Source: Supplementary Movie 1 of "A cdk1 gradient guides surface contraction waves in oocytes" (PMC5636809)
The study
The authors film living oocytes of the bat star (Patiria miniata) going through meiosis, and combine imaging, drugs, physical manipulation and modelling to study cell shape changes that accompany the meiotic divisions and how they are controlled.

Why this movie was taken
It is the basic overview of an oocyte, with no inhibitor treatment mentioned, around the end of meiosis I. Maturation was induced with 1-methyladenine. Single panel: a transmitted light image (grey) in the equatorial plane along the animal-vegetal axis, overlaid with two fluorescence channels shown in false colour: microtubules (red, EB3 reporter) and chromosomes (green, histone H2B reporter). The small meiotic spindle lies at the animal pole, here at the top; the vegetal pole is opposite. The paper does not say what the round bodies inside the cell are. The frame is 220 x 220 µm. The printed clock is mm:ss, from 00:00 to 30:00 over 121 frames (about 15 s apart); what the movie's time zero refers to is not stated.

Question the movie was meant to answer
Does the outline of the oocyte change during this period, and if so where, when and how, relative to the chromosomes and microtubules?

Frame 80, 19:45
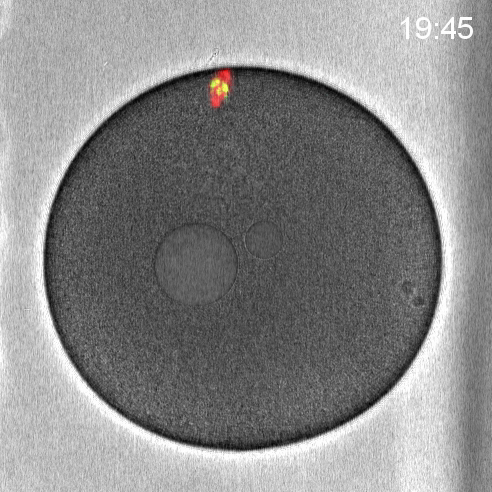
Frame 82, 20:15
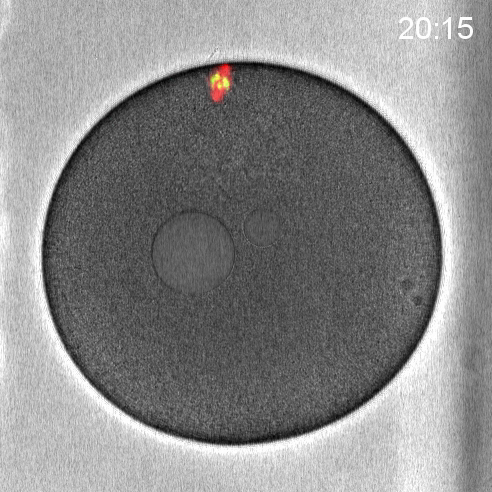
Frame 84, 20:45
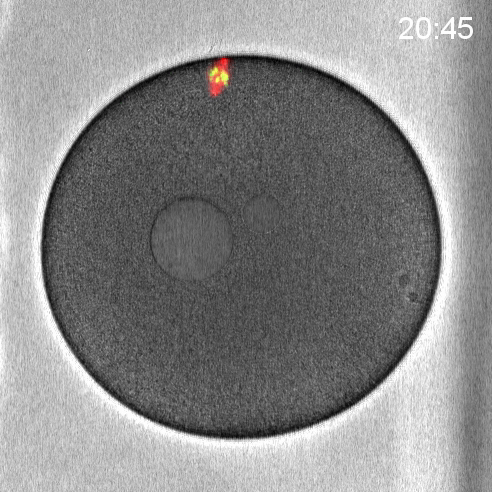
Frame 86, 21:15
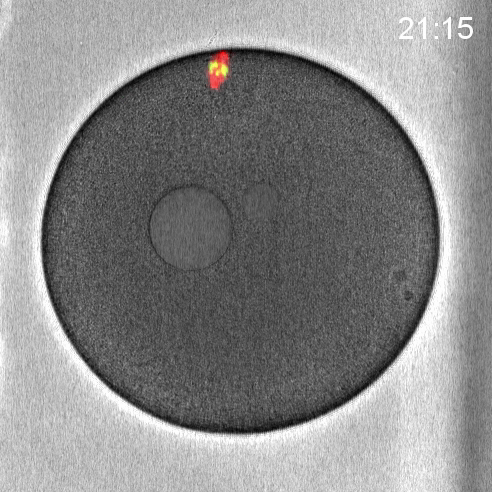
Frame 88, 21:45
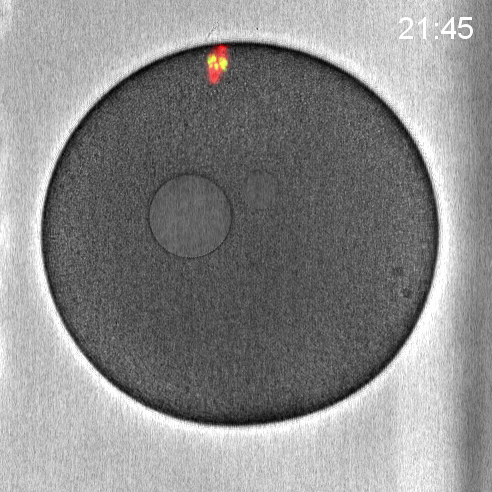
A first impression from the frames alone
The oocyte translates animalward, then back, in step with the wave, as a tension-driven squirmer would. Frames: the cell centre stays put or drifts vegetalward until about 18:00. It moves roughly 18 µm animalward while the vegetal pole is contracted, then roughly 25 µm vegetalward once the wave is on the animal half, and ends several µm vegetal of where it was at wave onset. The notes treat this sliding as a nuisance. Established: a droplet whose surface flows toward its high-tension pole swims toward the low-tension pole, with axial interior flow in the swimming direction. Inference: high vegetal tension followed by high animal tension predicts the observed direction, its reversal, the faster central inclusions and the lagging flank. The wave may therefore briefly make the oocyte motile. Stage drift, rolling, or pushing against jelly or a chamber wall remain possible.

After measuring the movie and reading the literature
Contraction wave shoves the whole oocyte back and forth
In four of four starfish oocytes filmed without an inhibitor, the whole cell shifts 5-22 micrometres toward its top pole and then 12-25 micrometres back while a contraction wave sweeps over it; whether it swims, recoils or pushes against its surroundings is not settled.

What could not be tested comes first. No bead or mark lies in the medium during the wave, cortical flow could not be tracked, and jelly or chamber contact is unknown. The mechanism is therefore open.

What is seen is clear. In the overview movie the oocyte shifts 22 µm toward the animal pole while its vegetal half contracts, then 25 µm back, ending 2-3 µm from its position at wave onset. Both poles travel together, volume barely changes, and the spindle stays in focus, so neither shape change nor rolling explains it. Inner bodies move about twice as far as the cell centre, flank granules a quarter to a half as far.

The same sequence occurs in 3 of 3 other contracting oocytes, 4 of 4 in all, along each cell's own axis (one scale assumed). The single Rok-inhibited oocyte moves only 2 µm. This makes the contraction wave, not the stage, the likely cause, though the inhibitor evidence is one cell.

Is it a tension-driven swimmer? Evidence divides. If myosin II or active RhoA stands for tension, position follows the polar imbalance (r 0.97 and 0.94) while speed does not (0.14 and 0.28), 2 of 2 against a viscous swimmer. But cortical myosin in Fig 2b stays high and peaks after the shape change, and a two-minute reporter lag would restore the swimmer. Using the flattened band instead, reversal comes 0.5-2.7 min before the band reaches the equator, nearer the swimmer's rule in 2 of 3 cells and nearer a spring's in 1 of 3; a fourth could not be tracked. Tracers look almost force-free in the first phase of the overview movie, more nearly pinned on the return, and one inclusion in Movie 3 moves about five times as far as its cell, too far for a free neutral swimmer. Contact with jelly or chamber probably restrains cells to differing degrees; that is inference.

The source paper shows the shift in Movie 1 and Fig 1b, but I found it neither described nor plotted in the text, Figs 1-4 or supplementary captions. The nearest paper, PMC6264906, reports the reversing flow, says the second half of the wave counteracts the first, and fits a whole-cell velocity as a nuisance. Wave-driven swimming is known in fly fat body cells (PMC12148041). What remains new is modest: the size, direction and repeatability of the displacement in four oocytes.

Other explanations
1. Tension-driven, force-free squirmer (first reader). For: direction and reversal in 4 of 4; flattening timing nearer this rule in 2 of 3; animalward tracers in Movie 1 imply B/U 1.27-1.35 (free neutral squirmer 1.5, pinned equatorial surface 1.0); surface flow toward the band is predicted in PMC6264906. Against: return-phase tracers 0.87-1.33, nearer pinned; in Movie 3 an inclusion moves about 5 times the centroid, where a free neutral squirmer allows at most 2.5 (one Movie 5 body gives about 2.4, compatible); myosin/RhoA timing 2 of 2 against. Probability 0.3.
2. Elastic, position-type displacement (elastic cortex or jelly). For; cells largely return; jelly intact is not ruled out here. Against: a check (2 of 3), and reporter lag. Probability 0.25.
3. Push, drag or partial anchoring on jelly, coverslip or chamber as the main cause. For: 4-fold spread in amplitude, strongly under-displaced Movie 3, pinned-like return. Against: same direction and order in 4 of 4. Probability 0.35; it overlaps with 1 and 2.
4. Stage drift or registration: under 0.04. It may explain the slow pre-wave drift. Against it: motion along tilted cell axes, phase with contraction, tracers that differ in displacement.
5. Rolling about the lateral axis: under 0.05; a 14 degree roll would lift the spindle about 22 µm out of plane, and it stays in view.
6. Shape change misread as translation: under 0.03; the volume centroid agrees.

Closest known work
Nearest, opened: PMC6264906 (same group, species and wave). Same: cytoplasm flows toward the animal pole, then reverses; most tracers return because 'the second half of the SCW counteracts the effect of the first half'; the downflow is attributed to relaxation at the vegetal side; a whole-cell velocity along the axis is fitted at each time step 'to account for CM movement during imaging'. Differs: that velocity is a free nuisance parameter, analysis is in the centre-of-mass frame, and in the passages read its size, cause or link to the wave is not discussed. What is left as new: the size, direction and 4-of-4 repeat of the displacement, and its near absence in one Rok-inhibited cell.
Opened: PMC12148041, Drosophila fat body cells swim by actomyosin waves contracting at the rear; same class of cause, but sustained migration rather than a there-and-back shift.
Not opened, listing only: PMC9614430 and PMC9473612, PMC3832532.

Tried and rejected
Background drift correlation: ambiguous on the left, spoiled by halo and debris on the right and bottom. PIV: peaks too weak. Hill-vortex tracer test: suggestive in one phase of Movie 1, failed on the return and in Movie 3. Velocity fitted as contraction moment plus restoring term: 12-50% of variance, wrong sign on the contraction term. Position-follows-polarity as a firm conclusion: withdrawn after the flattening test. Flattening ridge in Movie 5: not trackable. External debris as a fiducial: none usable. Net swimming: rejected for Movie 1, where net shift is 2-3 µm; Movie 5 is cut off before any recoil can be judged. Threshold outline in Movie 4 was unstable, so a circle was fitted.

